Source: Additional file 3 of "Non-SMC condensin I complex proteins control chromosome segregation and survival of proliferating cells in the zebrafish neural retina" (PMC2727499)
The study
The authors study condensin I, a protein complex that acts on chromosomes during cell division, in zebrafish. They work with a mutant in the gene for its subunit CAP-G, and with morpholinos (antisense oligonucleotides that block translation) against CAP-G and its partners CAP-H and CAP-D2.

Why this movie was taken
Eggs contain maternal cap-g mRNA, which could mask early functions of the gene in the mutant. The ATG-directed cap-g morpholino can also interfere with translation of this maternal mRNA, so injected embryos were filmed from early stages. Whole live embryos are seen at low magnification, apparently in transmitted light with no fluorescent marker. Wild-type embryos are on the left and cap-g morphants on the right, in two areas separated by a strip. The caption gives the period as 50%-epiboly to the 6-somite stage. There are 42 frames; the frame interval and scale are not stated, and no clock or scale bar is visible in the first and last frames.

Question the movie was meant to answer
How do cap-g morpholino-injected embryos fare over this period compared with wild-type embryos?

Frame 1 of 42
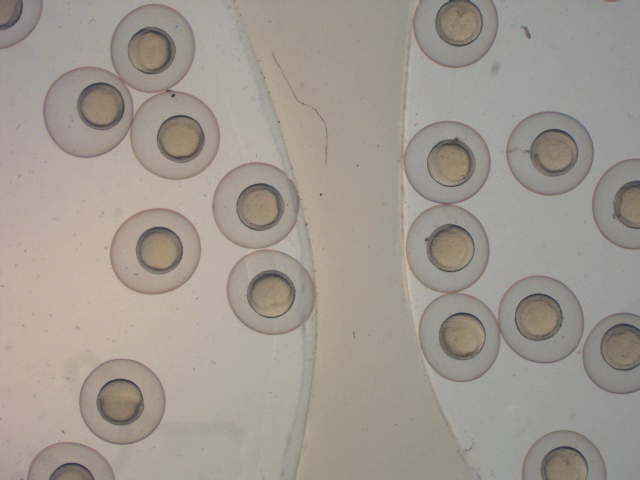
Each zebrafish embryo here is a sheet of dividing cells, the blastoderm, spreading over one large yolk cell inside its chorion. In normal epiboly, the enveloping layer, the deep cells and the nuclei-containing yolk syncytial layer move toward the vegetal pole, while gastrulation movements gather cells into the body axis. Every division needs compact, separable chromosomes. Condensin I, in which CAP-G, CAP-H and CAP-D2 work with an SMC2/SMC4 pair, helps shape and stiffen them; without it, sister chromatids can trail as bridges in anaphase. Maternal cap-g mRNA may carry mutants through these early divisions, so the ATG morpholino tests what happens when its translation is blocked too, although CAP-G protein already stored in the egg would escape.

Embryos in both groups are intact, with a greyer band of blastoderm, where cells scatter light, around clearer yolk, fitting the stated 50%-epiboly; varied orientations prevent exact staging. The morphants have therefore built a blastoderm and reached roughly the same stage as wild type, with no gross collapse. Several morphants carry small clumps on their surface, possibly material leaked at the injection site or shed cells. Chromosomes cannot be resolved at this scale, so mitotic errors could already exist unseen.

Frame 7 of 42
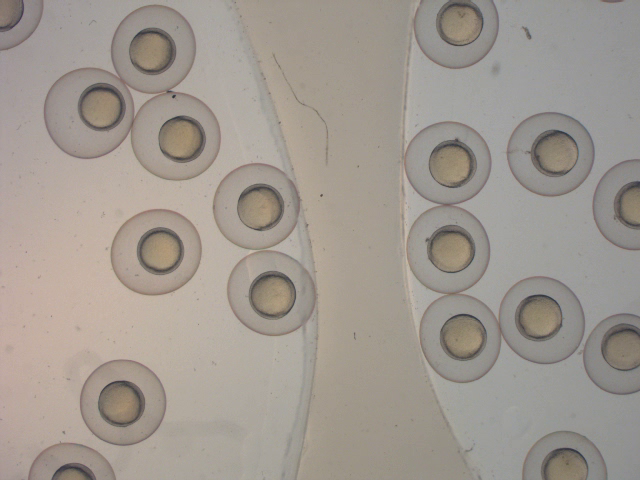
Epiboly is continuing in both groups. The clearest case is the wild-type embryo lying side-on, low in its group. Its blastoderm margin first crosses the yolk near the equator, with a small notch at one edge. Over the interval the line and notch fade, and by now a more continuous rim of cells encloses the yolk. The margin has probably passed toward the vegetal pole, although some rolling of the embryo could add to the change.

Morphant margins advance too, but the morphants already tend to keep more yolk bare. In profile, the edge without a cell rim covers 0–27% of the outline in seven wild types and 27–37% in five fully visible morphants. That is probably a slight lag, although tilt affects each embryo and the morphants may have started a little younger. In other work, spreading is driven by cell rearrangement and by actomyosin and membrane removal in the yolk cell, and zebrafish embryos whose mitoses stop in early gastrulation still complete gastrulation (PMC5319674). Faulty mitosis alone therefore need not halt this movement, and CAP-G protein left from the egg may also help. No morphant breaks down, and the surface clumps do not obviously grow, which argues against ongoing cell shedding.

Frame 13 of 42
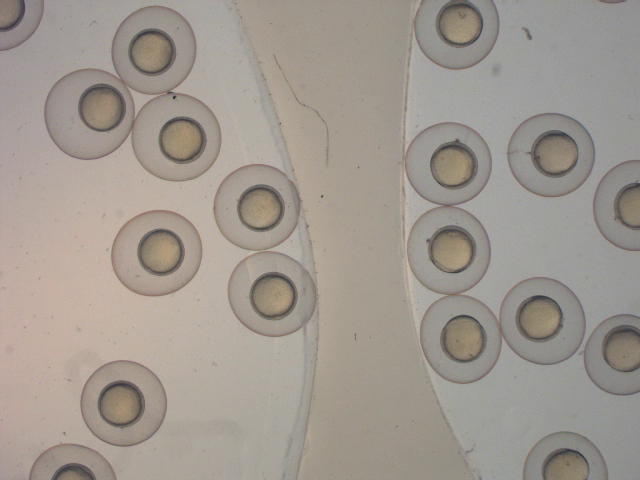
The blastoderm is now closing over more of the yolk in both groups, and it is further along in wild type. Wild-type cells even out into a complete rim, for example in the two embryos next to the dividing strip, where the last thin edges fill in by about frame 11. This fits late epiboly, when the margin is well past the equator and narrowing toward the vegetal pole.

Morphant cells advance as well, but each measurable morphant still keeps a thick cap on one side and a thin, bare yolk edge elsewhere. That bare edge is 17–25% of the outline in six morphants, against 0–6% in seven wild types. Tilt could mislead in any single embryo, but it should not sort the groups so cleanly, so the morphants are probably delayed in epiboly. Too few cells after faulty mitosis could cause this, as could slowing from the injection or a slightly younger start.

No morphant yolk bursts and no blastoderm disintegrates, so any chromosome errors have slowed tissue spreading at most.

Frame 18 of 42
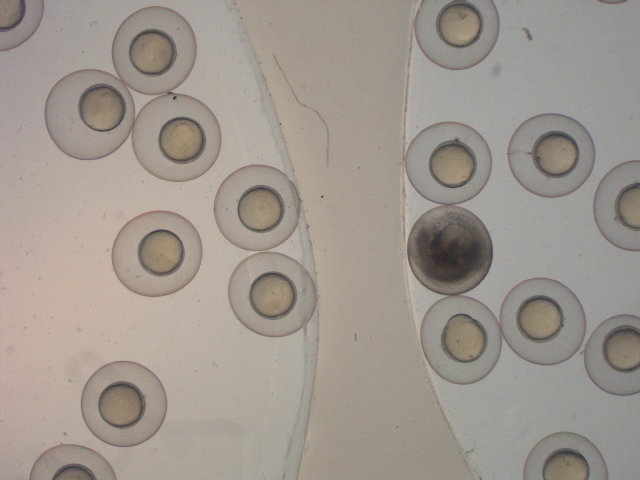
One morphant, the middle one of the three stacked beside the dividing strip, has burst during its delayed epiboly. Its outline gives way at frame 14 on the side toward the morphant below, exactly where its yolk edge was still thin and bare, while the blastoderm cap opposite stays smooth. By the next frame the yolk has shrunk and torn tissue surrounds it; the contents then spread and darken until they fill the still-intact chorion. This place and speed fit rupture of the yolk cell at its uncovered or barely covered part rather than gradual cell loss. Spilled yolk proteins probably precipitate in the dilute perivitelline fluid, turning it opaque.

In the zebrafish mutant betty boop, the blastoderm margin constricts too early and the half-covered yolk cell bursts (PMC2652113). A slow blastoderm that leaves yolk exposed while the margin tightens could bring similar stress here, but injection damage or morpholino toxicity could too.

The morphant below shows that stress without failing: its bare yolk bulges out as a rounded plug, pinched by notches where the blastoderm margin meets it. Other morphants are meanwhile covering their remaining thin edges. All visible wild types were already covered and stay intact, so lysis is not a general outcome.

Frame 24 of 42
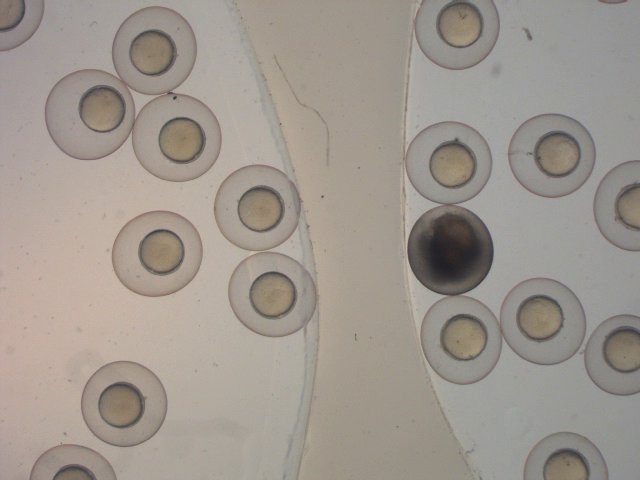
The morphant below the dead embryo is probably finishing epiboly. Its bulging yolk plug sinks steadily and the notches beside it close, until a smooth, nearly continuous rim encloses the embryo by about frame 24. This is what a blastoderm margin drawing shut at the vegetal pole would do. The embryo therefore still has enough cells, and a working contractile margin, to complete the movement despite reduced CAP-G translation. It does so late: wild-type outlines were covered by about frame 11, whereas most other measurable morphants became covered between frames 15 and 21 and this one last.

The burst morphant does not recover. Its contents keep darkening more slowly and settle into a dense mass within the intact chorion, as expected if released yolk proteins continue to precipitate.

The other morphants and all visible wild types keep intact yolks and rims with little change in outline. Lysis is confined to one embryo, and no body axis is clear enough yet to compare the groups.

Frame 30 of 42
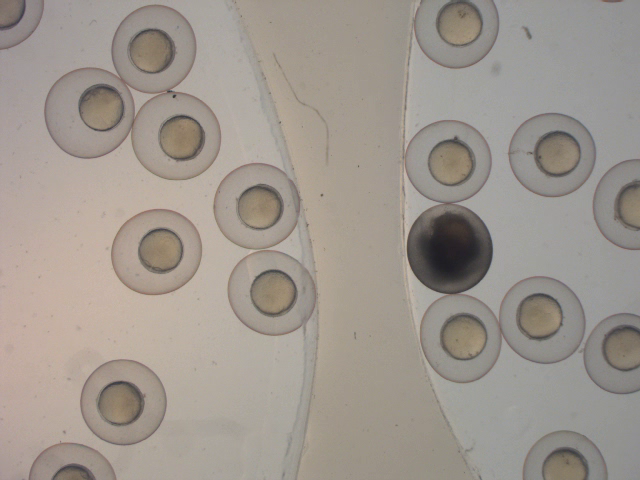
The embryos in both groups are probably passing from the end of epiboly into early axis building. If frames are evenly spaced and development runs at the standard rate, the stated stages put this point near the bud stage. In normal embryos, convergence and extension then pack cells dorsally into the neural plate and underlying axial mesoderm.

The change here is small. One wild-type embryo, the leftmost of the clustered three, gains a greyer, thicker patch along one edge, which may be its embryonic axis or one end of it. The morphant touching the embryo below the dead one also shows a slightly heavier rim on one side by the end. Tilt could contribute to both, and no somites are resolved.

The surviving morphants keep intact yolks enclosed by a cell layer, and none joins the burst embryo, whose precipitated contents barely change. Reduced CAP-G translation therefore has not caused progressive, group-wide lysis, although subtler cell loss could go undetected.

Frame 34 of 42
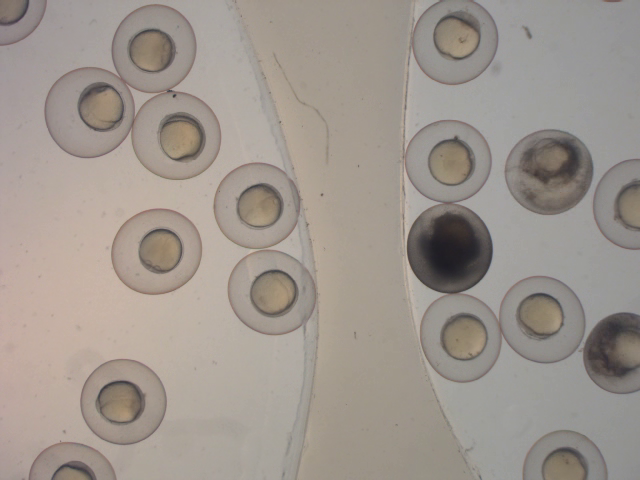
Two more morphants have now lost the integrity of their yolk cells, while every visible wild type stays intact. The embryo with a strand reaching to its chorion first becomes mottled and lumpy at frame 32, then sheds dark material mainly from the side away from the strand; the one at the lower outer edge ruptures within a single frame step, with torn, folded tissue spilling from yolk that is still partly rounded. Within a frame or two, yolk and tissue debris cloud both chorions. Three of nine visible morphants have thus burst.

These ruptures probably follow epiboly, making tension around uncovered yolk a weaker explanation than for the first. Mitotic errors may have killed enough cells to weaken the covering layer, but injection damage or toxicity remains possible. A weak layer does show in the intact morphant beside the lower ruptured one, where thin, translucent sheets separate from the yolk in frames 33 and 34.

Meanwhile, wild-type cells thicken along one side of the yolk, which becomes indented in the clustered embryos, fitting axis formation. The uppermost morphant rolls abruptly at frame 31, bringing into view a mound of tissue with loose flecks around it and a small notch opposite. It is probably building some axis, but the flecks suggest it is also shedding cells.

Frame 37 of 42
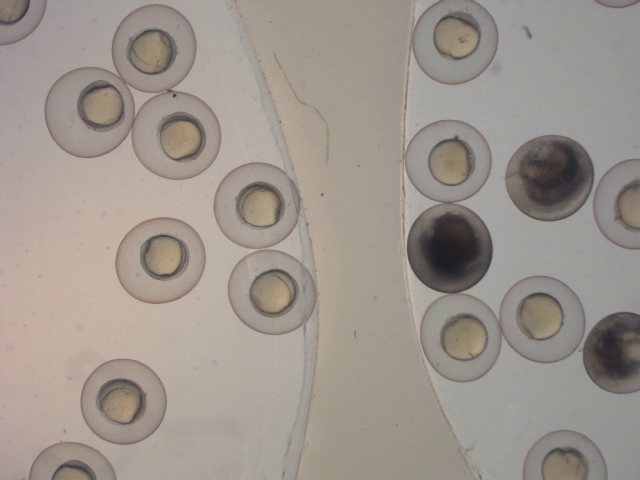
Wild-type embryos are building up their axis, as convergence and extension pack cells into a longer, thicker band around the yolk. The band deepens in the leftmost embryo of the cluster and in the two beside the strip, with an indentation where tissue meets yolk. Part of this comes from turning: curved edges of the axis lie across the yolk face in several embryos, and the isolated embryo rolls in one step at frame 37 to show a thick rim on both flanks. Individual somites are not resolved.

Most surviving morphants carry tissue on one side only, and the rest of the rim stays thin. In the morphant just above the first to die, the layer on the side away from the strip thickens into loose, translucent tissue and the yolk beneath flattens. This could be axis pressing on yolk, as in wild type, or a layer coming loose. The morphant below the first to die gains a ragged outer edge, and in the one nearest the lower ruptured embryo, loose translucent tissue moves round the yolk, probably because the embryo rolls. Poorly packed, thin axes would fit cell loss after faulty mitoses, or delay, though orientation prevents a firm comparison.

No further embryo bursts. In the two recently lysed morphants, the remaining clear yolk shrinks and debris darkens, repeating the first death's course.

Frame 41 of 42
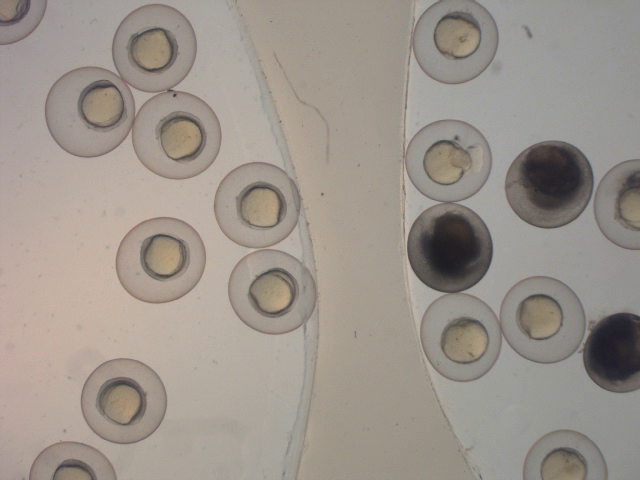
A fourth morphant has burst, the one just above the first to die, and its tissue gives way before its yolk does. The already loose layer on the side away from the strip lifts into a thin, arched sheet over frames 38 to 40, above yolk that is flattened and then indented. By frame 41 material bulges from that side of the yolk, and a torn, pale sheet floats free beside it. This order fits a weakened covering layer, probably from cells dying after faulty mitoses, although injection damage or toxicity is not excluded.

The morphant below the first to die is starting down a similar path. At frame 41 the tissue over its yolk turns lumpy and ragged, and the yolk under it loses its round outline. The morphant at the outer edge gains dark, cloudy material above its yolk from frame 39, probably cells or yolk escaping, though an axis turned into view could contribute. In the lower ruptured embryo, the last clear yolk turns opaque abruptly at frame 40, and debris lies outside the chorion, suggesting a leak.

Wild-type embryos all stay intact, and at frame 40 their cell layer is typically 16–24% of the embryo's radius around the yolk. It is only 9–10% in three measurable morphants, whose tissue is heaped in one place. Four of nine morphants have now failed, so losses are accumulating.

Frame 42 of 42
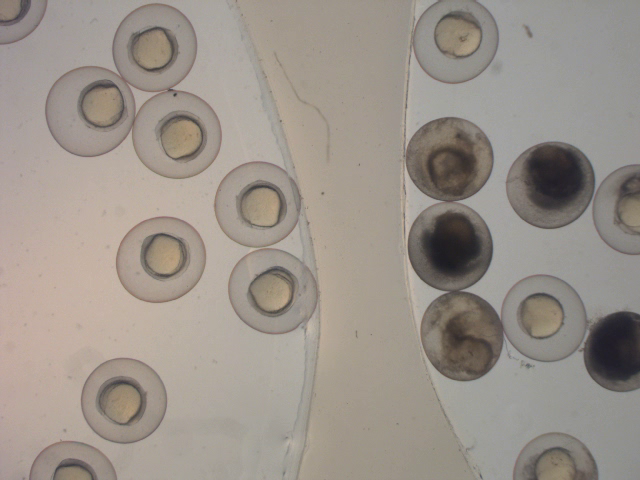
A fifth morphant has lost its yolk cell: the one below the first to die, which had probably closed its blastoderm. Folded, torn tissue and clouded yolk now fill its chorion. Completing epiboly therefore did not protect it. Its covering tissue had turned lumpy over a misshapen yolk one frame earlier, so tissue failing before yolk is now seen in two morphants. The fourth embryo's spilled yolk has meanwhile turned opaque, probably by protein precipitation. Both chorions cloud in this one step about as much as earlier victims did in two or more, so the last interval may be longer than the others.

Failure is still spreading. The lowest morphant has dark, cloudy material on both sides of its yolk, so it is probably the sixth to leak or burst, and the outer-edge morphant carries a raised, loose lump of tissue.

Every visible wild type remains intact with a thick axial band. At least five of nine visible morphants have burst, so *cap-g* morphants get through epiboly late, and many die during axis building. Mitotic failure as stored CAP-G runs down is a plausible cause, but chromosomes are unseen, and this movie cannot exclude morpholino toxicity or injection damage.

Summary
Zebrafish blastoderm cells spread over a single large yolk cell, then converge to form the body axis. Condensin I helps compact chromosomes so that these dividing cells can separate them. Both groups begin intact (frame 1) and both spread, but the morphants are slower: wild-type outlines are covered by about frame 11, most measurable morphants' between frames 15 and 21, and one's only near frame 24. Spreading continues, perhaps because CAP-G protein is stored in the egg, and because zebrafish embryos without mitosis can still gastrulate (PMC5319674).

One morphant's yolk cell bursts from frame 14, at its still-bare edge, and its contents darken, probably as yolk proteins precipitate. The others hold through frame 30. As wild-type tissue thickens into an axis (frames 30–42), two more morphants burst by frame 34, a fourth by frame 41 and a fifth by frame 42. All nine visible wild types stay intact. If filming was even and development ran at the standard rate, frames are about ten minutes apart, placing most deaths in roughly the last two hours; the final step may be longer.

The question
*cap-g* morphants lag in epiboly, mostly complete it, and then fare much worse than wild type. At least five of nine visible morphants burst, against none of nine wild types, and a sixth, the lowest, shows dark material around its yolk at frame 42. Intact morphants carry tissue on one side, but around most of the yolk their cell layer is about half as thick as in wild type (frame 40), though orientation limits that comparison.

The movie answers the question clearly for survival (compare frames 1, 30, 37 and 42) and partly for epiboly timing and axis development. It does not establish the cause: chromosomes and dying cells are not resolved, and no control-morpholino or rescued group is visible, so toxicity and injection damage remain possible. Morpholinos can have off-target effects through p53 activation (PMC1877875).

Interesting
1. Four of five ruptures follow the probable end of epiboly. Stored CAP-G may run down, or cell loss may pass a threshold. Since stopping mitosis alone need not stop gastrulation, dying cells rather than missing divisions may be what matters. I am fairly sure of the timing, unsure of the cause. CAP-G blots, anaphase-bridge counts, a cell-death marker with and without p53, and rescue with morpholino-resistant *cap-g* mRNA would test this.

2. Rupture takes different routes. The first embryo fails where its yolk is still bare, with its cell cap smooth (frame 14). In the fourth and fifth, tissue loosens over the yolk before the contents escape (frames 37–42), and a surviving morphant sheds thin sheets too (frames 33–34). So early death may follow from slow epiboly, later death from a weak covering layer. Confidence is moderate, from few embryos. Faster imaging of labelled membranes and yolk, with a cell-death marker, would show which layer fails first.

3. Morphants vary widely: some burst while others, such as the uppermost, keep intact yolks with a mound of tissue. Dose or stored maternal protein may differ between embryos. The variation is clear, its source a guess. Co-injecting a fluorescent tracer and comparing dose with time of death, alongside a mismatch morpholino, would test it.

